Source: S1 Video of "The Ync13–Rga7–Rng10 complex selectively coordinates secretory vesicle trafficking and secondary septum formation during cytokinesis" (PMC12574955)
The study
The authors use genetics, live-cell microscopy and binding assays in Schizosaccharomyces pombe to ask how secretory vesicles carrying septum-building enzymes are tethered and fused at the plasma membrane during cell division.

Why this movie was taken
It is the wild-type reference (label "wt") for similar movies of two deletion mutants. Trs120, a subunit of the TRAPP-II vesicle-tethering complex, is tagged with 3GFP and shown in greyscale; bright spots are Trs120-labelled puncta. Coloured lines are tracks of individual puncta, added by the authors with manual tracking software. Single panel, one middle focal plane, filmed continuously during contractile-ring constriction. The ring marker (Rlc1-tdTomato) was imaged separately; no separate ring channel is evident in the frames seen. Cells were grown in EMM5S minimal medium at 25°C. The printed clock is min:s, from 00:00 to 02:11; imaging was at 2–5 frames per second. No scale bar, and cell outlines are not marked.

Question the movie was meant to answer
How do Trs120 puncta move in a dividing wild-type cell, and where are they when last trackable?

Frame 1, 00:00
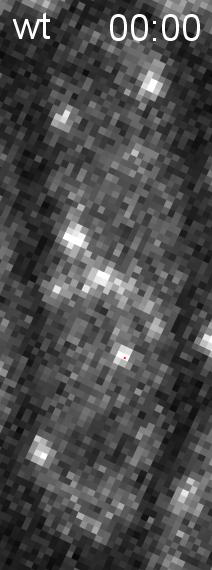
This is a rod-shaped fission yeast cell dividing in two: an actomyosin ring constricts at its middle while the plasma membrane behind it folds inward and glucan synthases build a septum. Those synthases are membrane proteins, so the cell must keep delivering them in secretory vesicles. From other work, vesicles leave the trans-Golgi or recycling endosomes, travel largely on actin cables with the type V myosin Myo52, and are tethered before SNAREs fuse them. The exocyst is one tether; TRAPP-II, which contains Trs120, is another, and in yeasts it is also linked to Rab11-family GTPase activation. The movie asks how Trs120-bearing compartments reach the division site and where along it they are lost.

Trs120 is already concentrated at the cell middle, where an uneven band of puncta crosses the cell roughly perpendicular to its long axis; this is probably the division plane, though the ring is not shown. Larger, brighter puncta lie away from it in both halves, probably trans-Golgi or endosomal compartments or vesicle clusters, while small faint ones are closer to what single vesicles would give. The authors have marked one punctum in the cytoplasm a short way from the band. A single frame cannot say whether it is heading there, and signal beyond the cell's sides belongs to neighbouring cells.

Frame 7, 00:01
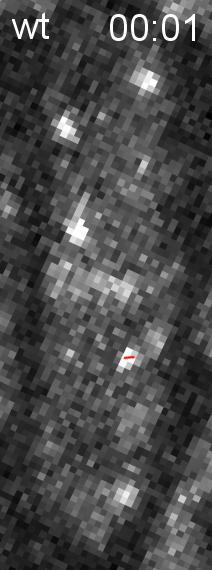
Over this first second the tracked Trs120 punctum is not on a sustained run toward the division site. It shifts by about its own width, mostly sideways, while the gap to the midcell band stays about the same. Taking a fission yeast cell as roughly 4 µm wide, that is a few tenths of a micrometre, whereas Myo52-driven cargo typically covers about a micrometre per second in other work. The punctum is probably jostling in the cytoplasm or loosely tethered, not yet pulled along an actin cable.

The large punctum beside the band also holds its place, and the two farther into that half of the cell move little, as expected of Golgi or endosomal compartments. In the other half, one bright punctum is lost almost at once and another emerges nearer the cell end. With one focal plane, these could simply be moving out of and into focus. Trs120 persists across the band as its bright patches reshuffle, but this flicker cannot be read as individual arrivals or fusions.

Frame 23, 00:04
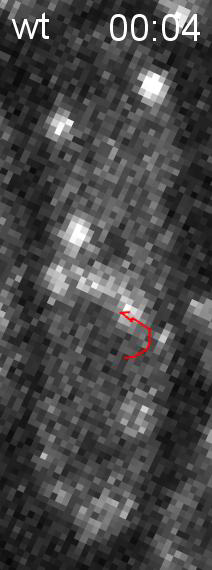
The tracked Trs120 punctum now reaches the division site, by a curved path with a fast final leg. It first drifts sideways toward the cell's flank, then turns and covers roughly a micrometre (assuming a 4 µm wide cell) in under a second, meeting the midcell band near one end. That burst fits Myo52 pulling it along actin, with the bend perhaps marking capture on a cable, though actin is not shown. The earlier sideways shift, which I read as jostling, may have been the start of this route.

Once there, the punctum slows sharply and stays bright, shifting only slightly for about a second. This suggests it has been captured or tethered near the membrane, but not that it has fused. A fainter Trs120 signal lay close to the turn, so the punctum's identity there is less certain. The large punctum just across the band stays put, so closeness alone does not bring a compartment in.

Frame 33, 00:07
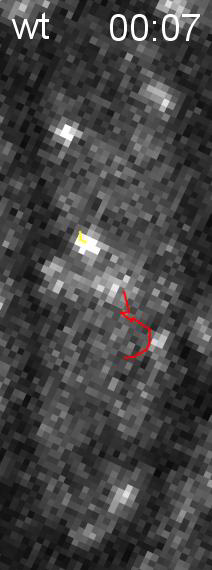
The first tracked Trs120 punctum ends its visible life at the division site. After its pause it makes one more short jump, a bit over half a micrometre on the same assumed cell width, into the midcell band. By 00:05 it is only a faint spot there, inward from the cell's flank, and then it can no longer be told from the surrounding signal. The vesicle may have fused, or Trs120 may have come off it first; it may also have left focus or blended into the band. The loss locates the endpoint but does not prove fusion.

The large punctum on the other side, now tracked, holds its place until after 00:06, then shifts about 0.4 µm toward the band and stretches. Its stillness was therefore a long pause, perhaps ending as a motor engages, though jostling could also explain so short a step. One distant punctum dims in place, probably drifting out of focus.

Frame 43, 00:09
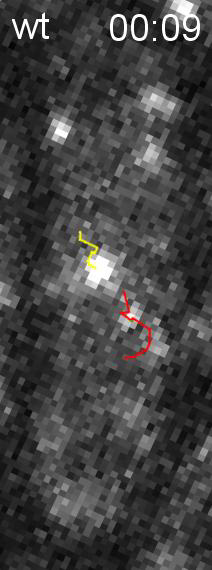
The large tracked Trs120 punctum now reaches the midcell band, so the shift at 00:07 was the start of a real approach. It travels in small, crooked steps, slipping sideways and then inward for a net 0.7–0.8 µm (same assumed cell width) in about 2 s, and has almost stopped by late 00:08. That average is well below typical Myo52 cargo speed, so intermittent motor pulling, drag on a large compartment or confined diffusion are all possible.

Unlike the first punctum, it does not fade on arrival. It stretches toward the band, then becomes compact and stays bright. This suggests docking or tethering of a vesicle cluster or a trans-Golgi/endosomal compartment, without visible fusion or loss of Trs120, though overlap with band signal may add to its brightness.

Across the band, a Trs120 spot flickers where the first punctum had paused. It may be another vesicle, but the first one returning to focus is not excluded, which further weakens a fusion reading.

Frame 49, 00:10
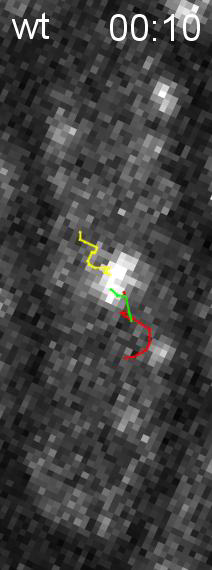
A second Trs120 punctum now enters the division site along nearly the same final leg as the first. The spot I called a flicker held its place at the first punctum's pause site, then covered about 0.6 µm (same assumed cell width) in under half a second. It slowed abruptly near the first one's last position. That burst is fast enough for Myo52, and the shared route suggests a common actin cable or entry corridor, although the first punctum coming back into focus and repeating the step is not excluded. The pause site is therefore probably a staging point short of the membrane, not the tethering place I proposed at 00:04.

The large punctum shifts sideways by a few tenths of a micrometre, then jitters around its new position without fading. The newcomer creeps inward until their Trs120 signals overlap in one bright, elongated patch. This fits compartments held close together near the membrane; merging or fusion cannot be resolved. Another punctum, which has sat near the flank beside the first one's bend since about 00:05, slips roughly 0.4 µm farther from the band around 00:09 and stays bright, so lying at the entry point does not by itself start a run inward.

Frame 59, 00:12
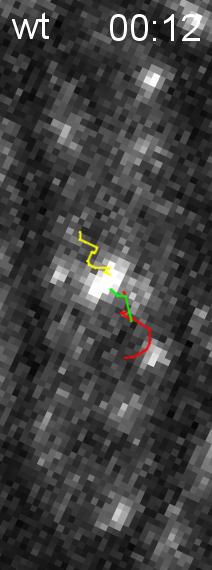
The Trs120 compartments gathered at the division site stay there rather than being used up. The bright patch left when the newcomer met the large punctum drifts about 0.3-0.4 µm along the band (same assumed cell width), mostly within the first second, then only jitters, with no clear loss of signal. This fits a tethered cluster with some freedom to slide near the membrane, although shifting brightness between overlapping compartments could look the same. Neither track lengthens, probably because the two can no longer be told apart, so being last trackable here does not mean Trs120 has left or a vesicle has fused.

The punctum near the flank keeps the position it slipped to, beside the first punctum's bend. It may be paused or loosely held there, but shows no run inward. A distant punctum creeps about 0.4 µm toward its cell end, so Trs120 compartments are not all drawn to midcell.

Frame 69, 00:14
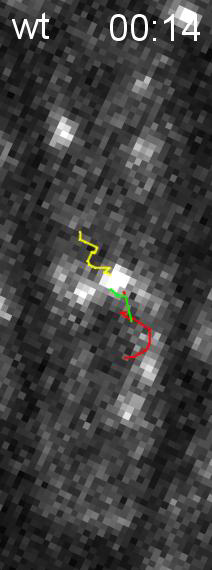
The Trs120 compartments crowded at the division site have not merged into one: the elongated patch now separates along the band into two puncta. Its two lobes are already hinted at just after 00:12, a dark gap opens between them by about 00:14, and they finish roughly 0.8 µm apart (same assumed cell width). The one nearer the large punctum's last marked position is compact and bright; the other is dimmer. This supports my earlier picture of separate compartments held close together and able to slide along the membrane, although one compartment splitting is not excluded. Which one is the newcomer cannot be told, and the dimming may reflect focus, so there is still no clear fusion.

The flank punctum is not anchored after all: it creeps about 0.5 µm farther from the band, for a total of roughly 1 µm outward since it came into view. At well under 0.2 µm/s this is too slow for a Myo52 run and fits drift in the cytoplasm, perhaps on a loosely moving cable. Farther out, one punctum in each half fades while another brightens almost in place, more likely movement through focus than traffic toward midcell.

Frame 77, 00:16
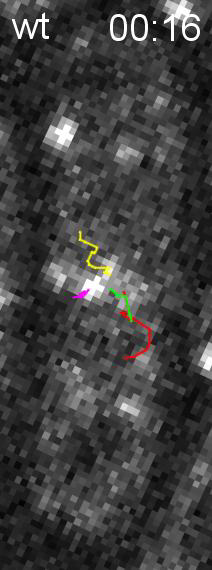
The division-site cluster is still rearranging, and the large Trs120 punctum now loses most of its signal near its last marked position. It dims over about a second, partly recovers nearer its neighbour, then is faint again by late 00:16. That uneven course does not look like one clean fusion; focus drift, Trs120 release or partial fusion could each contribute. My 00:12 statement that the compartments are not being used up is therefore less secure.

The dimmer punctum, now tracked, creeps along the band toward the large one, a net 0.3-0.4 µm (same assumed cell width) in just over a second, with slow, jittery steps. This fits tethered motion near the membrane better than a Myo52 run. It ends as the brightest spot, perhaps because the two signals overlap again; transfer or merging is unresolved. A separate punctum toward the opposite flank stays bright, so not all Trs120 in the band follows the same course.

The flank punctum dims at the spot it has drifted to, about 1 µm farther from the band than at 00:05. It fades without reaching the division site, probably by moving through focus, so dimming alone cannot identify fusion.

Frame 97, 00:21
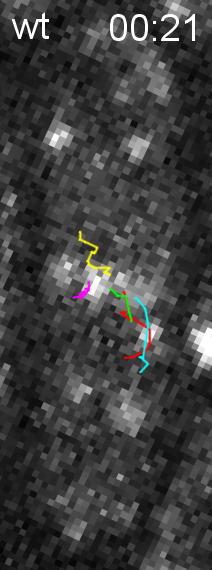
A third Trs120 punctum now makes the clearest run to the division site so far, and it is very probably the one that has waited near the flank since 00:05. That punctum dims at about 00:16 but can still be picked out where it had drifted to; from there the tracked punctum jitters until about 00:18, then covers nearly 2 µm (same assumed cell width) along the flank in under a second. The long wait, slow outward drift and sudden inward burst fit a compartment that lacked a productive hold on actin and was then pulled by Myo52, at or above the roughly 1.2 µm/s reported for Myo52-type cargo in fission yeast [PMC3386988]. Partial overlap with the first route strengthens the idea of a shared cable or corridor. The band brightens at its track's end by late 00:18, but this signal is lost within about a second. Fusion, Trs120 release and loss of focus all remain possible.

Another punctum then brightens beside the same starting place by 00:19, lingers, and moves about 1 µm along the route between 00:20 and 00:21, still short of the band. The flank may therefore be a repeated loading point. The cluster farther inward along the band persists, so not all Trs120 at the division site is lost so quickly.

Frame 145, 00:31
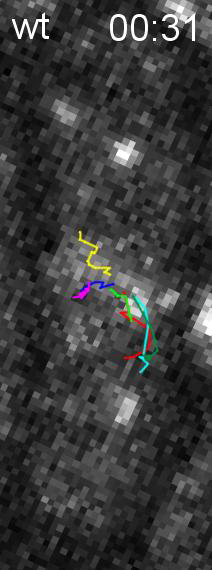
The route along the flank delivers again: a fourth tracked Trs120 punctum pauses near the shared bend at about 00:24, then covers roughly 1.8 µm (same assumed cell width) to the division site in under a second, arriving by 00:26. Its path nearly retraces the third punctum's, making a reused actin cable with Myo52 traffic more likely, though neither is shown. It is no longer distinct at its track's end, leaving fusion, Trs120 release and focus loss open. The untracked punctum that had come partway by 00:21 probably did not arrive then: a spot like it slips back about 0.8 µm toward the start of the route by 00:22 and lingers there, so it may well be the one that makes this run. Approach to the division site can apparently fail and be tried again, as expected if a motor detaches.

In the central cluster, a newly tracked punctum moves about 0.9 µm along the band between 00:22 and 00:23, reversing briefly on the way. That is near motor speed, so short motor steps fit as well as tethered sliding. The cluster stays bright until about 00:28, then dims by about a third relative to the cytoplasm, while the flank-route end of the band holds or brightens. The whole cell has also dimmed by about a third since the start, as bleaching would do, but the centre falls faster than that. Gradual fusion, Trs120 release and focus drift cannot be separated.

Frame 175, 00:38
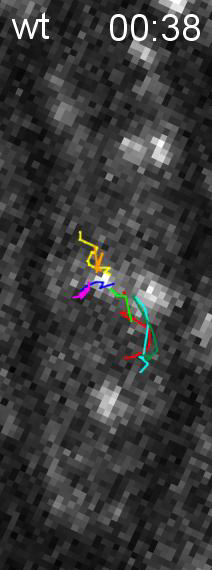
Trs120 builds up again at the division site, so the dimming I described by 00:31 was not a lasting loss of the compartments there. By 00:32 two concentrations stand out, one in the central cluster and one where the flank route meets the band, and both remain at 00:38. New arrivals or refocusing could restore them, which makes fusion a weaker explanation for the earlier fading.

A newly tracked punctum brightens near the large punctum's old route at about 00:32 and, for about a second from 00:33, shifts back and forth over about 0.4 µm (same assumed cell width) at the inner edge of the band. This fits tethered or confined motion better than a sustained Myo52 run. A bright spot persists just beyond its last marked position, so the track's end again does not establish fusion.

The flank-end patch lasts for seconds without a visible run feeding it. Distant compartments dim and recover nearly in place, as expected from focus drift, though one ends as two spots.

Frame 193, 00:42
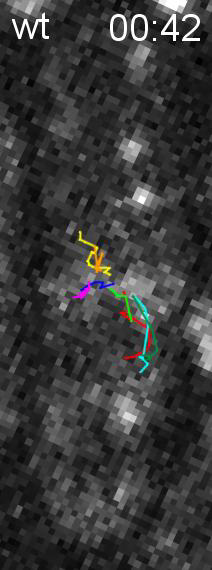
One Trs120 compartment in the half opposite the flank route makes a fast partial run toward the division site. Of the two neighbours at 00:38, the outer one can be followed step by step as it travels about 1.5 µm (same assumed cell width) inward in about a second, while its partner stays behind. That speed matches Myo52-driven transport, so directed runs are not confined to one half of the cell, though actin is not shown. The compartment then stays bright and only jitters until 00:42, still more than 2 µm from the middle of the band, suggesting it has stalled or lost its motor's grip. The other neighbour dims and recovers nearly in place, so the pair behave as separate compartments.

At the division site, the compact flank-end patch becomes diffuse from about 00:39, while the central spot lasts longer and is lost by 00:42. Broad Trs120 signal remains across the band, so release, fusion, dispersal and focus drift are all possible. No new tracked arrival accompanies this loss.

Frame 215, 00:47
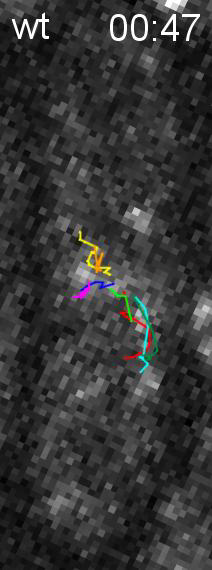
Two large Trs120 compartments, one in each half, now shift toward the division site, but both stop short. In the half with the flank route, a bright compartment stretches and moves about 1.2 µm (same assumed cell width) to the route's start, most of it in the second before 00:44, then jitters there and dims. This strengthens the idea of a staging point, perhaps where actin cables gather. A smaller punctum lies partway along the route for part of this time, but no vesicle can be followed leaving the compartment for the band.

In the other half, the spot I described as stalled was only pausing. It first slips back slightly, then moves inward about 0.9 µm along a bowed path in roughly a second around 00:43, and afterwards only jitters, still nearly 2 µm from the middle of the band. The short bursts separated by a wait of several seconds fit a large compartment that Myo52 grips intermittently, though actin and motor are not shown.

Both dim by 00:46, as does a more distant compartment, so focus drift is likelier than fusion. Trs120 still spans the band.

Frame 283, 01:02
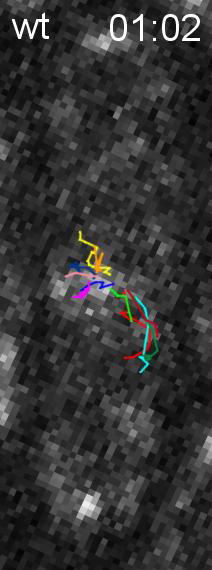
The Trs120 compartments now gather again at the middle of the division site, and this time both flanks feed it. A punctum bright near the flank opposite the busy route at 00:49 jitters, then moves about 0.6 µm inward along the band (same assumed cell width), and an intense spot marks its track's end by 00:52. A second track from the same region runs about 1 µm inward by 00:54, in under a second. Short motor steps could explain both, tethered sliding mainly the first. The central spot drifts only about 0.2 µm before dispersing between 00:59 and 01:02. That dwell of several seconds resembles the roughly 8 s that Trs120 puncta stayed at the division site in earlier work [PMC4833314] and suggests tethering, but overlapping compartments may sustain it. Fusion, Trs120 release and focus drift remain possible; a distant compartment is bright at 01:02, so bleaching alone is unlikely.

The shared route delivers again: at 00:52 a bright punctum partway along it runs inward, covering roughly 1.7 µm to the band by 00:53. This is the same speed and direction as the earlier runs. A punctum still sits partway along the route afterwards, probably a follower waiting its turn. The compartment stalled in the opposite half brightens again at 00:49, supporting focus drift for its earlier fading.

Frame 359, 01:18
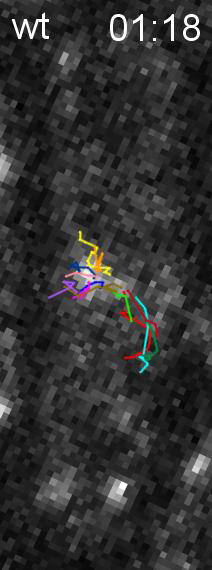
Trs120 compartments keep shuttling along the division site rather than being delivered to it by new long runs. A punctum from the flank opposite the busy route joins the central cluster by 01:07, along a crooked track spanning about 0.7 µm (same assumed cell width), repeating the inward movement seen around 00:50. Between 01:11 and 01:12 a new track crosses the middle of the band, about 1.5 µm in just over a second, from the opposite-flank side to near the flank-route end. That is faster than the earlier sliding and fits a short motor run, perhaps on ring-associated actin, which is not shown. A bright spot already lay near the track's end at about 01:11, so the identity of the punctum during the crossing is not certain. By 01:18 the centre is bright again and the flank end dim, so return, a different punctum or focus drift are all possible, and fusion is not established.

The shared route gains no track. A distant compartment stays bright throughout but drifts only about 1.3 µm in 16 s, mostly across the cell, far too slow for a Myo52 run and consistent with a trans-Golgi or endosomal compartment.

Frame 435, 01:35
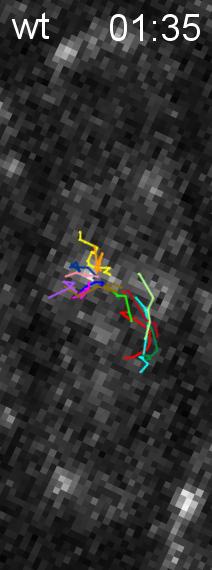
The route along the flank is active again: after more than half a minute without a new track there, a Trs120 punctum runs along it to the division site. It lights up partway along the route at about 01:31 and moves inward, its track covering roughly 2 µm (same assumed cell width) in under a second and ending farther into the band, near the flank. The speed and inward direction fit another Myo52-driven run on actin, with both motor and cable inferred. The punctum itself is last distinct at the flank end of the band just after 01:32, so the final segment of the track is less certain. No distinct punctum remains at that end by 01:35, so fusion, Trs120 release and focus loss stay open.

A large compartment sat within about 1 µm of the route's start from 01:21 to 01:30, then dimmed as this track appeared. It may have released the tracked punctum, supporting the staging-point idea, but no departure is resolved and focus drift would look similar.

Within the band, the central cluster disperses by 01:24, brighter patches appear toward both flanks at 01:27, and these dim by 01:30. Trs120 compartments there are probably transient and redistributing, with no fusion established.

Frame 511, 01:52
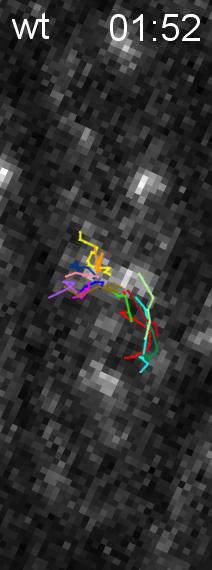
The Trs120 compartments keep collecting and dispersing within the division site, without a new tracked delivery. The central cluster brightens strongly at 01:38 and has dimmed by 01:41. A bright spot then sits between it and the flank-route end at 01:44, the strongest signal lies nearer that flank at 01:46, and by 01:52 it is back at roughly the 01:44 position. This could be tethered compartments sliding along the membrane, but with seconds between these views, separate puncta entering and leaving focus would look similar, and neither fading shows fusion.

In the half with the flank route, a large compartment reappears within about 1 µm of the route's start by 01:38 and stays there to 01:52. That favours focus drift over the release I suggested for its dimming near 01:30, and shows that waiting there need not produce a run. Another spot shows between it and the band at 01:40-01:42 without being seen to arrive. The large compartment in the other half brightens while holding roughly 3 µm from the middle of the band (same assumed cell width), consistent with a trans-Golgi or endosomal compartment coming back into focus.

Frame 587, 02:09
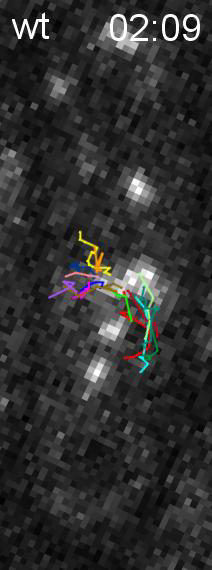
The flank route delivers another Trs120 punctum. Just before 01:54 a punctum partway along the route moves inward about 1.1 µm (same assumed cell width) in under a second, and a bright spot sits at the track's leading end near the flank. Later segments zigzag there and turn inward by 02:00, while the bright spot is no longer distinct by 01:57. A quick approach followed by slow wandering fits Myo52 transport giving way to tethering near the membrane; fusion, Trs120 release and focus loss remain open.

In the same half, a compartment brightens from about 02:00 roughly 0.7 µm short of the band (same assumed cell width), close to where the first two puncta paused. It holds there through 02:09, as does the larger one behind it, so waiting near this staging area again produces no visible run. Band signal near the flank-route end dims by 02:03, then becomes broad and strong by 02:09, through local regrouping, unseen arrivals or refocusing.

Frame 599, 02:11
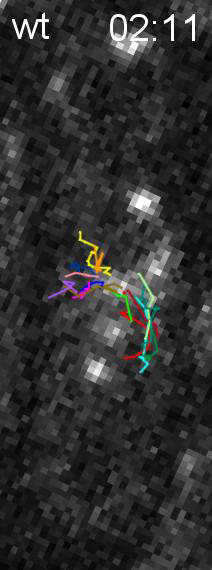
In the last two seconds, the Trs120 compartments gathered near the flank-route end disperse again. By late 02:10 their broad, bright patch has become a dimmer streak reaching roughly 0.6 µm (same assumed cell width) along that flank into the opposite half. A cluster loosening along cortical actin or membrane would fit, but no single punctum can be followed outward, and movement through focus remains possible.

In that half, the large compartment steps about 0.4 µm toward the band, mostly within the first second, then stalls about 2.5 µm from its middle. The compartment waiting near the first puncta's pause site dims in place while its neighbour stays bright; this could be local focus drift or Trs120 release.

No new track appears. Across the movie, tracked puncta were last seen mainly at various positions across the division site, after fast runs from one flank or shorter movements within the band. This supports repeated delivery and tethering there, but Trs120 alone does not show fusion.

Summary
A dividing fission yeast cell must supply its ingrowing plasma membrane with vesicles carrying septum-building enzymes. Over 131 s, Trs120 marks compartments that approach the division site, linger and disappear from view. One flank is served repeatedly: puncta make fast inward runs at about 00:03-00:04, 00:18, 00:25-00:26, 00:52-00:53, 01:31-01:32 and 01:54. Most cover about 1-2 µm in under a second, at or above the roughly 1.2 µm/s reported for Myo52-type cargo [PMC3386988], though neither motor nor actin is shown. In earlier work Trs120 accumulation at the division site depended on the formin For3 [PMC4833314]. Starting a run is not automatic: one punctum waits near the flank from 00:05, drifts about 1 µm outward and then very probably runs at 00:18, and the next comes partway by 00:21 and seems to slip back. Other compartments come in slow, crooked steps, such as the large one at 00:06-00:09. At the division site, puncta jitter, slide or make short quick moves along the band; clusters separate (00:14), dim (00:31), regroup (00:32-00:38) and shift between centre and flanks (00:50-01:18, 01:38-01:52). Larger compartments, probably trans-Golgi or endosomes, often wait 1-3 µm away. The cytoplasmic signal falls to less than half by bleaching, yet the centre of the division site stays at about twice the cytoplasmic level or more, suggesting continuing supply and tethering. Distances assume a 4 µm wide cell.

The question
The movie answers this partly. Trs120 puncta move in two ways: quick, directed runs toward the division site, and irregular movement near or along it, some slow (00:09, 00:16, 00:33) and some near motor speed (00:22-00:23, 01:11-01:12). Most are last trackable at scattered positions across the division site, from near the flanks to the centre, and not at one spot; the accumulated tracks at 02:11 show this best. They end within roughly 1.3 µm of the cell's axis, with none at the outermost edge. This resembles earlier tracking, in which Trs120 puncta reached the whole furrow with a slight bias just behind the ring [PMC4833314]. Whether an endpoint here lies on the furrow membrane or at the constricting ring is unclear without a ring channel. Loss of a track does not prove fusion, because Trs120 release, overlap and focus drift remain possible. This is one cell, with manually chosen tracks.

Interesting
First, the tracked fast runs share one flank and a common path, and puncta may wait or slip back there before running. A persistent actin cable could act as a delivery lane that a motor must catch; I am moderately confident, since a single plane may hide other lanes, and compartments in the other half also made quick partial runs (00:38-00:39, 00:43). Imaging Trs120 with an actin-cable marker and Myo52 in fast volumes, then inactivating Myo52, would test it.

Second, Trs120 compartments move along the division site, in both directions, before being lost. Tethers may hold vesicles loosely while they search for fusion sites, motors may shift them on ring-associated actin, or puncta may just cross the focal plane; my confidence is low to moderate. Tracking Trs120 with a vesicle cargo and an exocyst subunit, with and without exocyst function, would help.

Third, large compartments pause short of the band, moving closer around 00:43-00:44 and waiting at 01:38-01:52 and 02:00-02:09. They could be donors releasing vesicles locally, but no departure was resolved, so my confidence is low. Two-colour volume imaging of trans-Golgi or endosome markers with a synthase would show whether they do.

